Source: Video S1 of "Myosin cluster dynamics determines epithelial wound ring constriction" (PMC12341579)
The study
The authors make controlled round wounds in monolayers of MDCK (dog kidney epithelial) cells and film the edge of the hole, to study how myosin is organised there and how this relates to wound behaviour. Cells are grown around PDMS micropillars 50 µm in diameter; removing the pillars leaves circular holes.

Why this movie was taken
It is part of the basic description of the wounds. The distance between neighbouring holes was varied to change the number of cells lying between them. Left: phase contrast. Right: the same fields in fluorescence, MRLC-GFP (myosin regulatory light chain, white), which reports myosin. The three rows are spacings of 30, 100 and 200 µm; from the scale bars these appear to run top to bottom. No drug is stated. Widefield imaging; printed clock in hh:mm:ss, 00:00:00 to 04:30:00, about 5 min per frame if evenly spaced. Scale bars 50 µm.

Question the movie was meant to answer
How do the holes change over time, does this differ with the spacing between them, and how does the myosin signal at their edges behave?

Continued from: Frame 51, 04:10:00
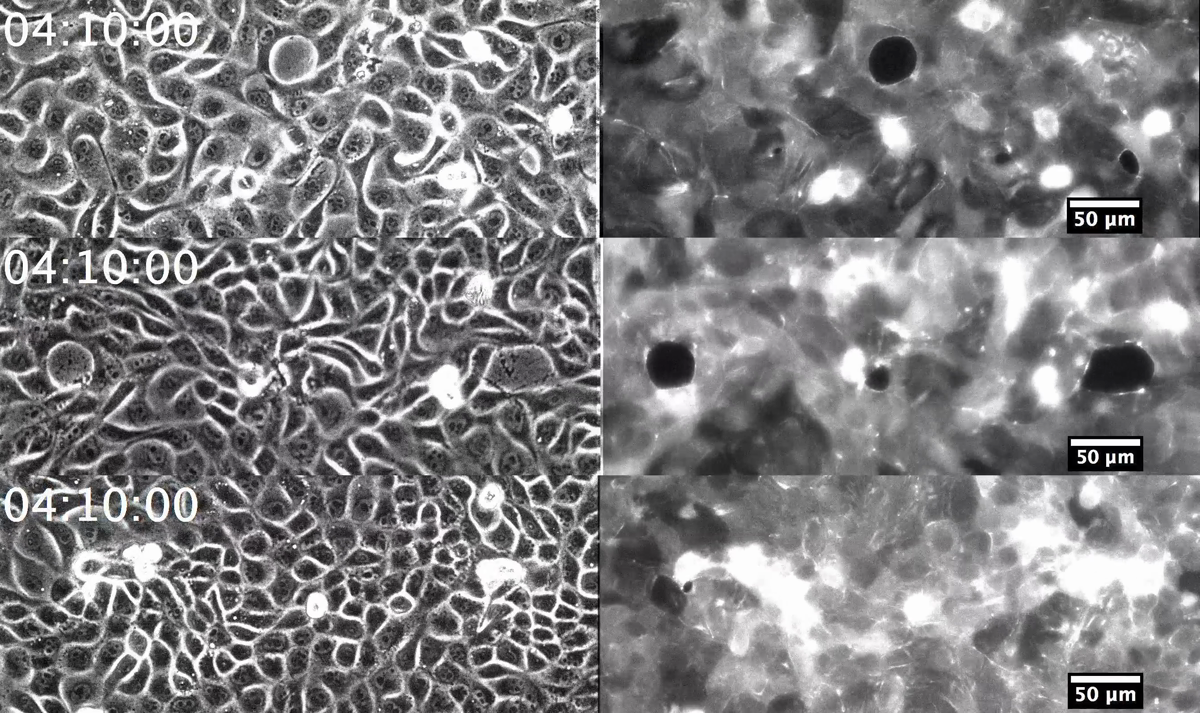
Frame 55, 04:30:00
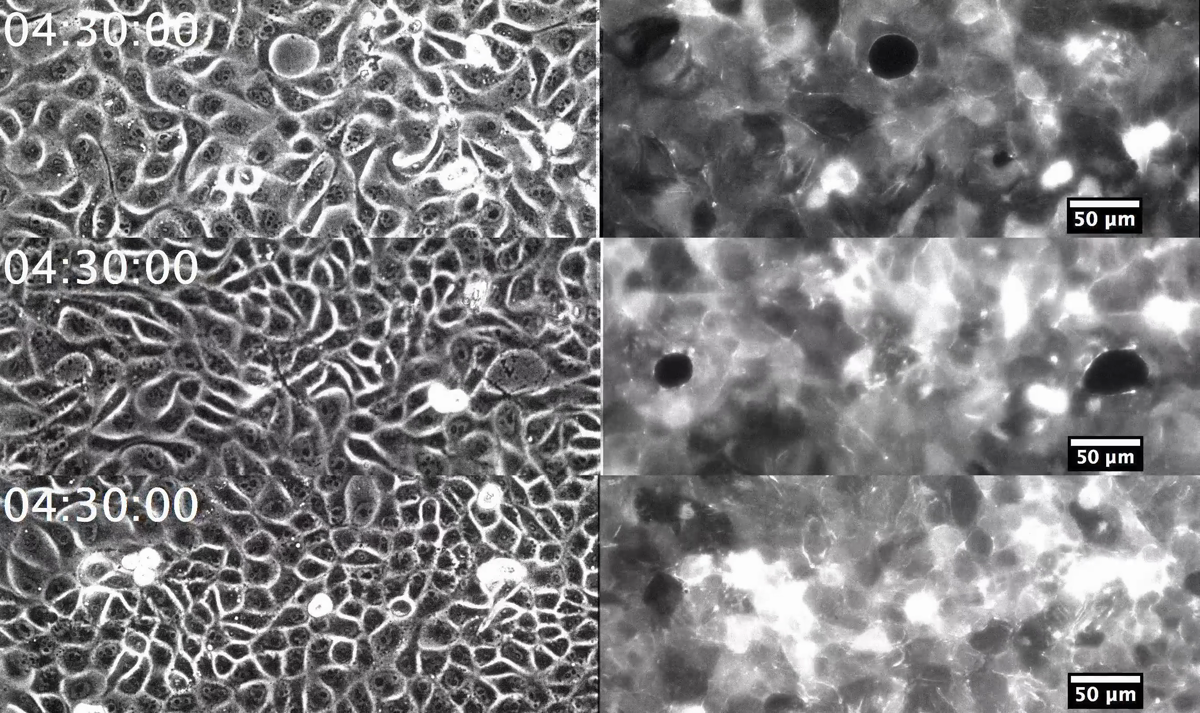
Edge cells finish most of the remaining closures by the end of the movie. The 200 µm speck seals by about 04:25, and the middle 100 µm hole dwindles from about 16 µm and disappears by 04:30. Only scattered MRLC-GFP spots remain at that site, fitting loss of an organised edge once cells meet. At 30 µm, the lower-right hole nearly vanishes. A dark spot at the fourth lower site widens from about 5 to 10 µm beside a phase-bright groove, probably a residual gap or cleft between cells that opens slightly again.

In the left 100 µm hole, the upper edge descends by about 9 µm while the lower barely moves (height about 32 to 23 µm), again local advance or contraction. The right one rounds along its angular upper margin, with bright myosin on its flatter base, and shrinks slightly, probably as pull along the rim evens out. The third upper 30 µm hole stays about 33 µm across.

Closure therefore does not follow spacing in simple order: both visible 200 µm holes close, while two of three 100 µm holes remain open. With so few holes, local mechanics and adhesion are plausible causes, and edge myosin alone does not predict the outcome.

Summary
The MDCK cells act as a mechanically coupled sheet. Each hole is closed by its own ring of edge cells, probably through contraction along the rim combined with local cell advance, against pull from the surrounding tissue. At 00:00 the margins are mostly smooth and already lined with uneven MRLC-GFP segments and spots, and rim myosin rises further by 00:30. By 01:00 most holes have shrunk, but neighbours differ widely. From 01:30 some close from one side, and the first seals by about 01:55. Three of the ten full 30 µm holes and the right 200 µm hole have sealed by 02:30. From about 02:10 an MRLC-GFP-poor cell advances behind a myosin-rich front across the long-stalled third lower 30 µm hole, sealing it around 03:40. The left 200 µm hole closes mainly from its right side and seals by about 04:25, and the middle 100 µm hole by 04:30. At 04:30 one 30 µm hole (about 33 µm) and two 100 µm holes are clearly open, with a dark spot, probably a residual gap, at the fourth lower 30 µm site. Edge cells also round up, break up or divide, briefly reshaping margins.

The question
The movie answers partly. Holes close over hours, usually losing roundness on the way, and organised rim myosin is lost once they seal (00:00, 02:30, 04:30). By 01:00 the 30 µm holes keep a median of about 45% of their area, against about 70% at 100 µm and 50–60% at 200 µm. The larger holes lose at least as much absolute area, however, so starting size can explain much of this. Both visible 200 µm holes close and two of three 100 µm holes do not, so spacing gives no simple order. MRLC-GFP lines open margins as a discontinuous, spotted rim at all three spacings, and bright spots can often be followed for tens of minutes. Rims can stall while myosin-rich, so enrichment does not predict movement. Few holes, unequal starting sizes, uneven reporter expression, a late loss of sharpness and no force measurement prevent a firm conclusion.

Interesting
1. The third upper 30 µm hole widens around 02:05–02:30 and never closes. Its left and lower edges, where rim myosin is weak relative to the cells behind, retreat most, while a right and a lower neighbour are closing. A locally weak rim may yield to tissue pull, but it is a single case. Laser-cutting a rim segment or a tissue bridge, with traction and strain mapping across many pairs, would test it.

2. Myosin lines run outward from corners of some 100 µm rims (clearest at 01:00), so neighbouring cell borders may carry rim tension into the tissue. In a companion movie with labelled E-cadherin, junctions run outward from the rim and some carry myosin where they meet it, so I am fairly confident of the lines but less of their load. Cutting a line and measuring recoil and corner shape would test the link.

3. Some holes close from one side. At the third lower 30 µm hole a whole dim cell, nucleus included, moves in; at the left 200 µm hole similar dim cells stay still while the opposite side advances. Low MRLC-GFP therefore does not by itself mark a crawling lamella. Confocal actin imaging with a volume marker, and Arp2/3 or Rac inhibition compared with ROCK or myosin inhibition, would separate crawling from contraction.

